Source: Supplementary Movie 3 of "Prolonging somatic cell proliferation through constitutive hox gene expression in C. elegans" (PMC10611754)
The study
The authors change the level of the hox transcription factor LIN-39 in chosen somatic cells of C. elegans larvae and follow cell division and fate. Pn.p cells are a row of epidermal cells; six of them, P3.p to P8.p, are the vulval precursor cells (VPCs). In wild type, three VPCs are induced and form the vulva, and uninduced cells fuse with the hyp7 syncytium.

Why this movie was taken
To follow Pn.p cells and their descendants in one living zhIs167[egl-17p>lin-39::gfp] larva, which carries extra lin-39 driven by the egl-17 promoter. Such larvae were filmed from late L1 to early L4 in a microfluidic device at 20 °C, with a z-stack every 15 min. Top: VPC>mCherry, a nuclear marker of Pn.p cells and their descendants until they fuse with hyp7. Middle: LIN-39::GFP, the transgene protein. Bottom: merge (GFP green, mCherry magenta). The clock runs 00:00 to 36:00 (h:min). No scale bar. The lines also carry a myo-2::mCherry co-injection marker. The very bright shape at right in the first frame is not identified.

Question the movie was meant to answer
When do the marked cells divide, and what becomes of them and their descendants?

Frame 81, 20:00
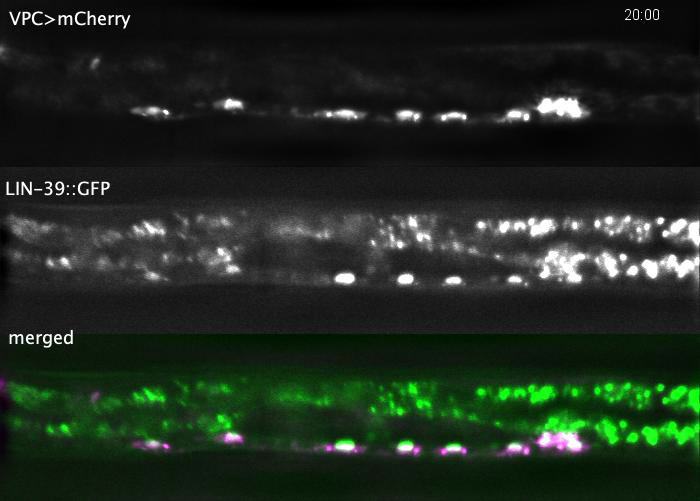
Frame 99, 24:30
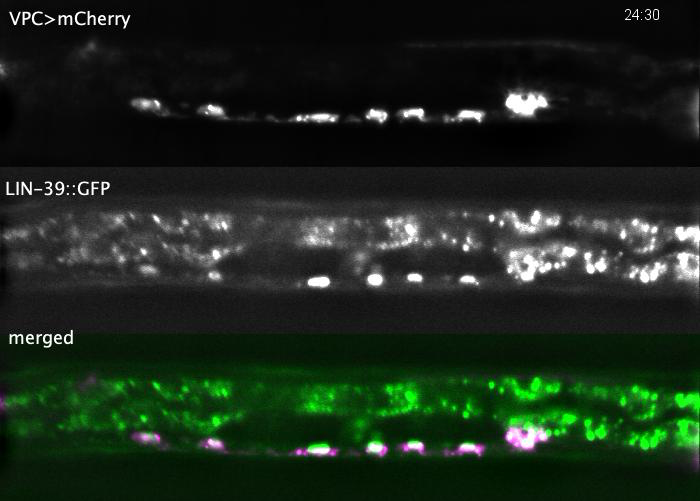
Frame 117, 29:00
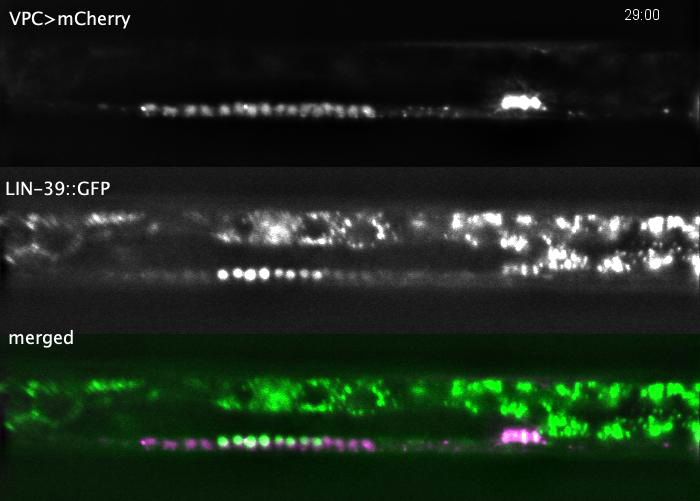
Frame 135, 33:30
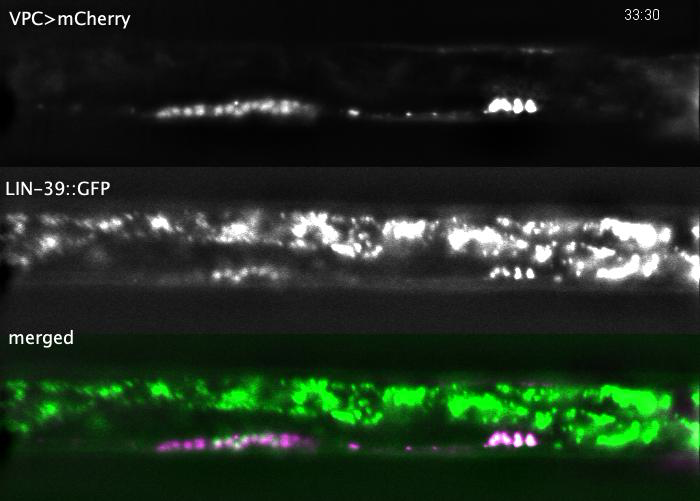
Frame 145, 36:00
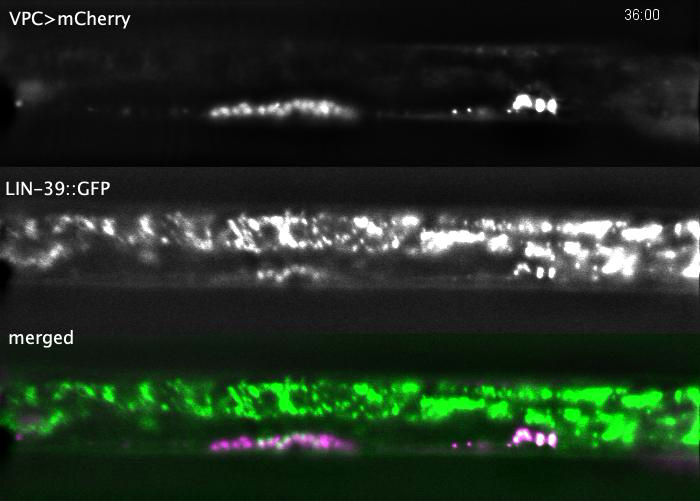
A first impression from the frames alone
After a very long wait, the divisions run at a fast cadence, which argues against simple whole-animal slowness. Seen: all six row nuclei are single at 26:30. The first round runs 26:45-27:15, the second 28:00-28:45, and the third starts about 29:30, so rounds are roughly 1.25-1.5 h apart. Established: in standard lineages the vulval rounds are about two hours apart near 20 °C. Inference: a larva that is merely growing slowly should also cycle slowly. A late start followed by normal or fast cycles suggests the hold acts before division (a quiescence or heterochronic gate, or a developmental pause) and then releases all cells together. This weakens the slow-growth explanation I favoured in the summary.

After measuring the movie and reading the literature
Stalled worm larva then divides vulval cells fast
In one larva the vulval precursor cells waited about 20 hours, during which their row also did not lengthen, and then divided at intervals of about 1.25-1.5 hours; a sibling with a shorter wait divided almost as fast, so the quick rhythm does not tell whether the wait belonged to these cells or to the whole animal.

What could not be tested comes first: the films carry no moult, feeding, gonad or cell-cycle readout, and no nls::gfp control was filmed. The cause of the wait is therefore inferred, from one larva.

The observation holds. Six of 6 row cells are single at 26:30. Four of 4 induced lineages divide at 26:45-27:15 and again at 28:00-28:45; a third round begins near 29:30, but is not resolved to its end. Intervals are 1.25-1.5 h, give or take one 15 min frame. The brightest cell stays single throughout the wait.

The inference goes half way. A uniformly slowed larva should also cycle slowly, and this one does not; the sibling, starting about 5.5 h earlier, divides at 1.25-1.75 h. A pause followed by release fits better. But fast cycles cannot place the pause in the vulval cells or in the animal. The span of the cell row gives a hint. It does not lengthen from 7 to 27 h here (-1.8 px/h, interval -3.6 to -0.1), while the sibling's grows at 11 px/h from 7 to 15 h. I therefore favour a whole-animal pause, at about 0.55. Against this, the sibling's row is also flat from 15 to 21 h before its divisions, its overall growth loses significance at the strictest fit, and the nuclei and markers of the stalled larva keep increasing. A pause before the vulval divisions that acts on the whole animal is known in starved larvae (PMC4063711).

Movie 1, with only the endogenous reporter, has intervals of 2.0-2.75 h. Both larvae with extra LIN-39 are faster, but the nearest values differ by one frame and there are three larvae in all. That LIN-39 shortens the cycle is open, not shown.

The source paper prints two time points of this larva 1.5 h apart and, in the passages read, discusses neither onset nor rhythm. Its Fig. S3B conflicts with the film: a panel marked 11 h shows a duplicated P5.p, yet in 4 of 4 frames around 11 h that cell is single, and by eye the panel matches frame 108, at 26:45. On that reading the 'early duplication' is the start of the late round. A position fit does not prove it, since it also gave a false best hit; the authors' raw stacks would settle it.

Decisive test: nls::gfp larvae in the same device and session, with moults scored and a CDK sensor in the vulval cells.

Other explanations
(a) A hold in the vulval precursor cells alone (LIN-39 keeping G1 arrest, or a heterochronic gate). FOR: LIN-39 is reported to keep these cells in G1; release within 30 min. AGAINST: the row stops lengthening; the 1 sibling with the same transgene divides about 5.5 h earlier. Missing test: moult timing. Probability 0.2.
(b) Uniformly slow development. FOR: late onset. AGAINST: 4 of 4 intervals are no longer than the sibling's. Probability 0.1. Here the first reader is right.
(c) Extra LIN-39 shortens vulval cycles; this concerns the rhythm and can hold with any of the above. FOR: 2 transgenic larvae at 1.25-1.75 h, 1 non-transgenic at 2.0-2.75 h. AGAINST: the nearest values (1.75 and 2.0 h) differ by only one frame; different strain and session, temperature not checked. Probability 0.15.
(d) Clock or splice artefact. AGAINST: clock continuous, no large jumps after frame 27. Probability 0.03.
(e) The wait is misjudged because P5.p had divided by 11 h, as Fig. S3B labels it. AGAINST: C is single by eye at 10:30-11:15. FOR: the authors may have unprojected stacks. Probability 0.07.

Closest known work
PMC4063711 (opened, passages): nearest. Food removal arrests larvae early in L3 before vulval divisions, by a global mechanism. Same: a hold before the first vulval division acting on the animal. Differs: deliberate starvation, no lin-39 transgene; division intervals after release not found in the passages read. Left as new: only that one fed-device larva, after a long wait, divides at 1.25-1.5 h intervals.
PMC7880687 (opened, passages): CDK sensor that separates G0 from G1 in vulval cells; the test needed, not this question.
PMC10611754 (opened, source): precocious and prolonged divisions; no cycle lengths found in the passages read.
PMC9047341 (not opened, abstract opening): larval stages deviate from proportional scaling. Differs: stage durations.
PMC5512614 (not opened, abstract): immobilisation generally leads to rapid developmental arrest.
PMC8327290 (not opened, abstract): microfluidic larval imaging; stalls not checked.

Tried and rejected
Automatic nucleus counts in the main movie: too noisy, although the same count gives a clean 6 to 12 step in Movie 1. Body width: thresholds jump in Movie 2. Linear growth comparison over the whole sibling record: hid a plateau from 15 to 21 h, found on re-test. Position search for the source of the Fig. S3B panel: false best hit at frame 97. First crops of Movie 1 missed the row, redone. Movie 4: no vulval intervals.

